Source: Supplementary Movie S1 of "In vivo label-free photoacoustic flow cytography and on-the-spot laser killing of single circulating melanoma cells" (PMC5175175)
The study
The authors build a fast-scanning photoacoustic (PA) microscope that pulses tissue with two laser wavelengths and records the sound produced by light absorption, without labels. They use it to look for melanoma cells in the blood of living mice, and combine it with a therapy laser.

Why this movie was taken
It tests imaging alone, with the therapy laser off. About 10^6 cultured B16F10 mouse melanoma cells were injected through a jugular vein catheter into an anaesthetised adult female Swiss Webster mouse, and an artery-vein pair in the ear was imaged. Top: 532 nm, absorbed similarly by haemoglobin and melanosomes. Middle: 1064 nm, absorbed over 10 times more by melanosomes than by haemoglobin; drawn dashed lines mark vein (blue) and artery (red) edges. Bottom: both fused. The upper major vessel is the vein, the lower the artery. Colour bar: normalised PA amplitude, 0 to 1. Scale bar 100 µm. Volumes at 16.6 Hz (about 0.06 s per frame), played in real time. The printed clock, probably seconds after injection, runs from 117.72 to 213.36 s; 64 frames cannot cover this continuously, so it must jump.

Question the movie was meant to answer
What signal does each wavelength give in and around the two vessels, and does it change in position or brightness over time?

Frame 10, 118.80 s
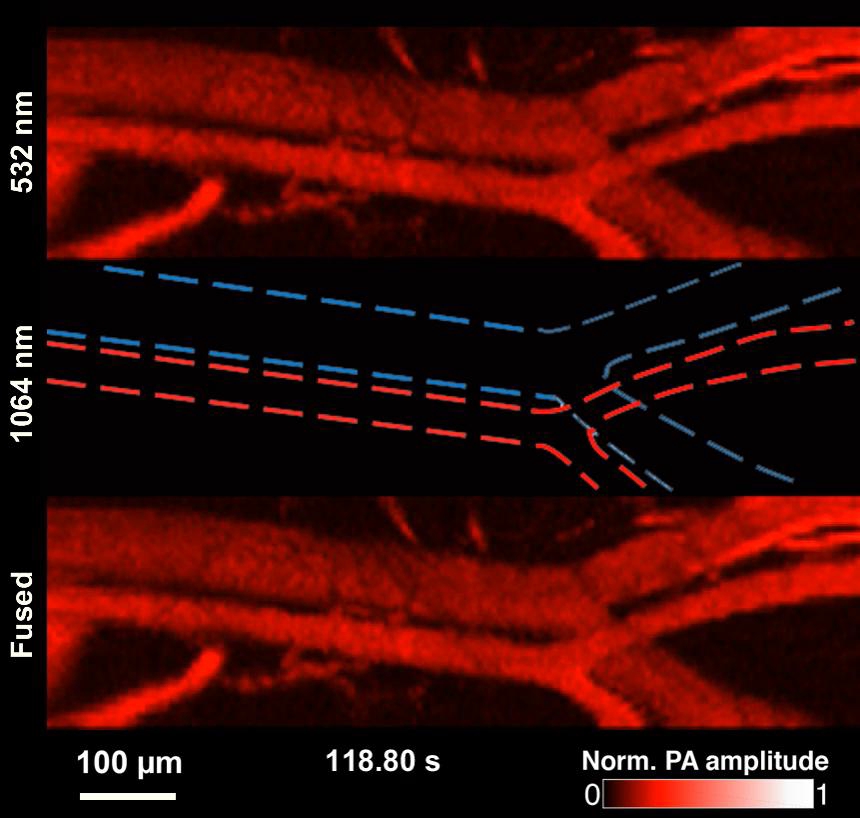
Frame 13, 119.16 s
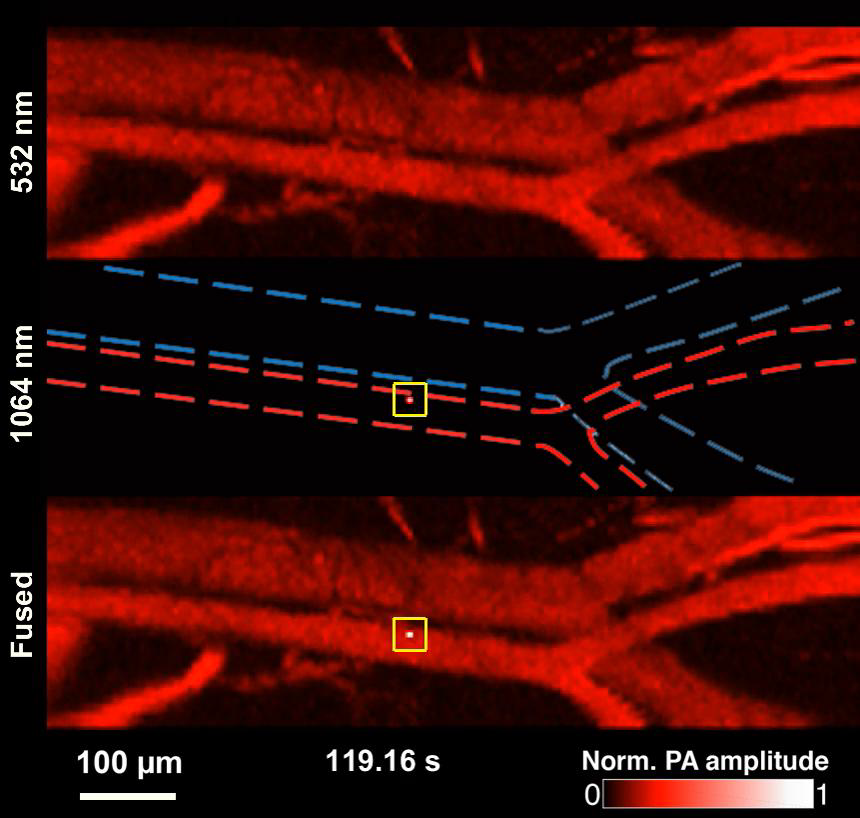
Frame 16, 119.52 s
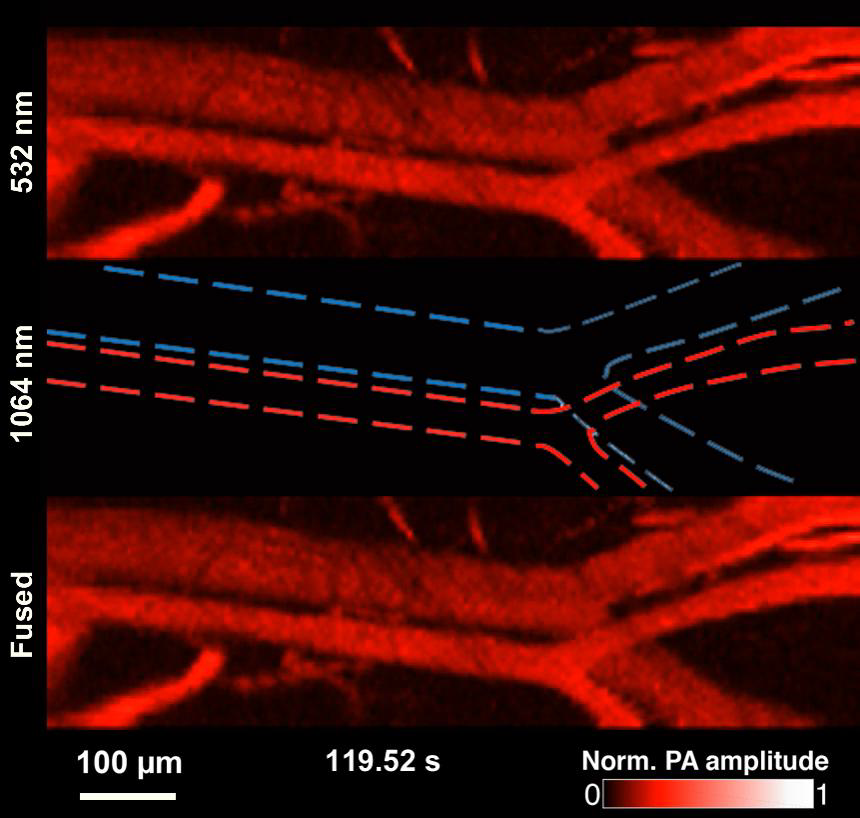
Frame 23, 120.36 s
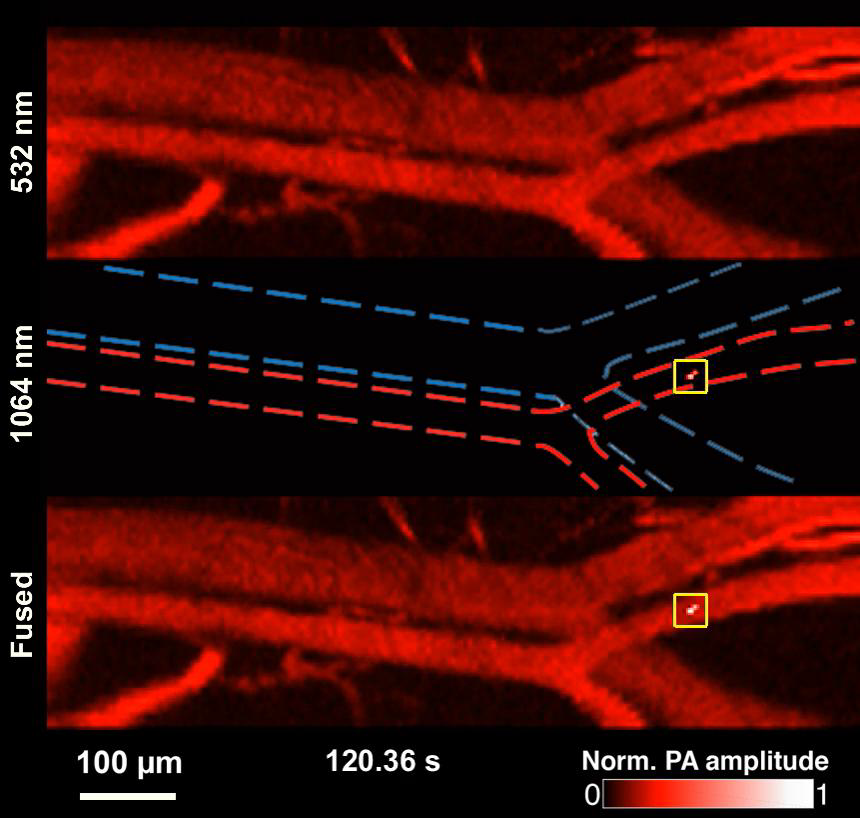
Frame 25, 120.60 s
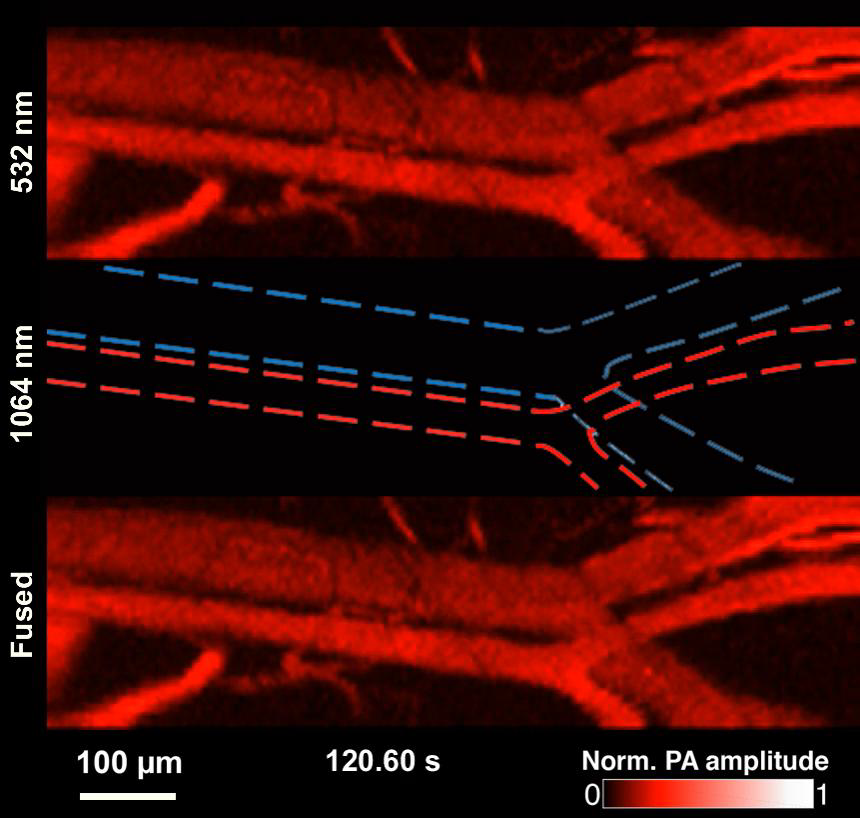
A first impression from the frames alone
Both stray 1064 nm signals appear only in images that also detect a tracked cell, so detectability may rise and fall across the whole field. Seen: tracked particles are detected in 15 of 64 images (frames 6, 9, 13, 14, 17, 23, 24, 28, 29, 31, 34, 38, 43, 51, 55). The only two unboxed signals, each seen once, both fall within this set (frames 24 and 31), although they lie in other vessels or hundreds of µm away. If strays were independent of tracked detections, this would happen about 5% of the time over the movie, or about 10% counting only the passage windows (about 7 of 19 and 8 of 28 images). With two events this is only a hint. Inference: part of the blinking may be common to the whole field, such as 1064 nm pulse energy, depth shifts with breathing or pulse, or per-image normalisation and thresholding, and not only tumbling of each cell. The 1064 nm view is black without the speckle seen at 532 nm, so a cut-off probably hides weak signals.

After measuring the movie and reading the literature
Paired melanoma signals fit chance
Two of 64 frames show an extra, unboxed melanoma-like signal beside a boxed one, about what 17 randomly timed signals would give, so the movie does not show that detection rises and falls across the whole field, although two events cannot rule it out.

The movie follows melanoma cells through an ear artery and vein. At 1064 nm, where melanin outshines blood, cells appear as brief spots that vanish and return. The first reader saw that the only two unboxed spots lay in frames that also held a boxed one, and asked whether the whole field brightens and dims together.

The deciding tests, raw 1064 nm amplitude along tracks, pulse energy, breathing, a fixed melanin target, cannot be run on these files. What can be counted is this.

The observation is correct: 17 spots in 15 of 64 frames, 2 of them unboxed, in frames 24 and 31. The strays resemble the boxed spots in size, brightness and position inside veins.

Whether 2 of 2 is surprising depends on what a box means. If the 17 spots come from independent cells and the authors boxed one per frame, a second spot in a frame is automatically the stray. Then 1.84 paired frames are expected and 2 seen, P=0.61, and the first reader's statistic is guaranteed. If each box series is one cell, strays fell in its visible frames with P=0.057-0.105. That is a weak hint for shared blinking, and I cannot remove it.

I favour the first reading. None of the 13 one-spot frames lacks a box, and the vein spot at frame 38 sits near the wall (0.84 across) although later ones lie mid-vessel (0.47, 0.31, 0.40), with an abrupt change in apparent speed. But the paper describes the vein passage as one cell, the lone-spot rule is my inference, and one possible lone unboxed spot in S4 (frame 29) speaks against it.

The S4 tube phantom tests shared instrument blinking separately: 89 boxes in 120 frames, variance/mean 0.90. Strong modulation (40% of images 'on') would have been detected in every simulation and 60% in 67-92%; 80% would mostly escape. S4 is another session and cannot speak about breathing. In S1, the 532 nm vessel brightness and image position do not follow detection, but they are only proxies.

The first reader was right about a cut-off: Fig. 3c has a 1064 nm baseline that Fig. 3a shows as black, and all 17 spots peak at 0.55-0.94. A cut-off with local causes would suffice; the authors describe a cluster's fluctuation that way. The cause remains untested.

Verdict: real coincidence in two frames, explained about 75% by chance and labelling. Nearest opened paper is the source itself; nothing new in biology is left.

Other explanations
1. Field-wide change of 1064 nm pulse energy, about 7%. For: 2 of 2 strays share a frame; P 0.057-0.105 under null (b). Against: null (a) P=0.61; S4; 532 nm vessel brightness does not differ between detected and dark frames (clip 1 1.001 vs 0.997, p=0.91; clip 2 0.990 vs 1.003, p=0.16). Limits: 532 nm is only a proxy, its display seems to mix neighbouring volumes (lag-1 noise correlation 0.45, lag-2 about 0), and S4 is another session, in a tube.
2. Breathing or pulse moving the ear in depth, about 6%. For: plausible in a living ear, and absent from S4, so S4 says nothing against it. Against: in-plane shift at most 0.27 px, no difference (p=0.20, 0.50); steady 532 brightness. Depth motion is not visible.
3. Per-image normalisation or varying threshold, about 3%. For: a cut-off is well supported. Against: normalising each image to its own maximum would equalise the brightest signal, but it is 0.56 in frame 9, 0.55 in 34 and 0.94 in 14. A varying cut-off is untested.
4. Strays are noise or non-melanoma spots, about 9%. For: each seen in one frame only. Against: peaks 0.71 and 0.78, inside the boxed range 0.55-0.94; size 7-11 px as boxed ones; both in veins; authors report none of similar amplitude in 20 min before injection.

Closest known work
PMC5175175 (opened, read in full): nearest. Same data; reports fluctuating signal of one cell cluster with a local explanation. Left over: the co-detection count, which proves chance-level under one null and weak under the other.
PMC10924425 (opened at passages): high-speed photoacoustic microscopy of stained tumour cells, 7.53 fps; uses P=1-exp(-p) for frames holding one or more cells, the independent-arrival model used here. No two-cell correlation in passages read.
PMC7677561 (opened at passages): tests circulating-cell counts against Poisson, finds excess variance over minutes to hours, attributed to real changes in cell number; fluorescence, much longer scale.
PMC7069252 (opened at passages): array tomography of suspected melanoma cells in patients; no shared blinking in passages read.
PMC7846772 (search abstract only): fluence variation and motion are recognised problems in spectroscopic photoacoustics.
Nothing is left as new biology.

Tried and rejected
532 brightness, background and shift against detection: no relation in either clip (smallest p 0.16).
S4 shared frames: no excess. First S4 count missed top-edge and merged boxes and was redone. One unboxed spot was found in 120 S4 frames, at frame 29, a frame where a check lists no box; not checked by eye, but if real it shows that an author's box can be missing from a lone signal in that movie, which goes against the lone-signal rule.
532 nm spots recur at one place in two successive images: 28-29, 33-34, 52-53, weaker 24-25 and 53-54. With the noise correlation this suggests shared volumes in the 532 display. 33-34 (601,116) fits the tracked vein cell extrapolated to the half-step (about 602,115, my arithmetic). 52-53 (236,113), 0.88 across the vein, has no 1064 signal; a melanoma cell in a dark frame or a blood-cell clump, undecided. A dark frame with a cell would be expected under either reading, so it is not used. The clock steps 0.12 s per image, so half of the 16.6 Hz volumes may be unshown (inference).
Earlier colour-bar values differ by up to 0.18 from a check, which uses a wider window; the latter covers all 17.

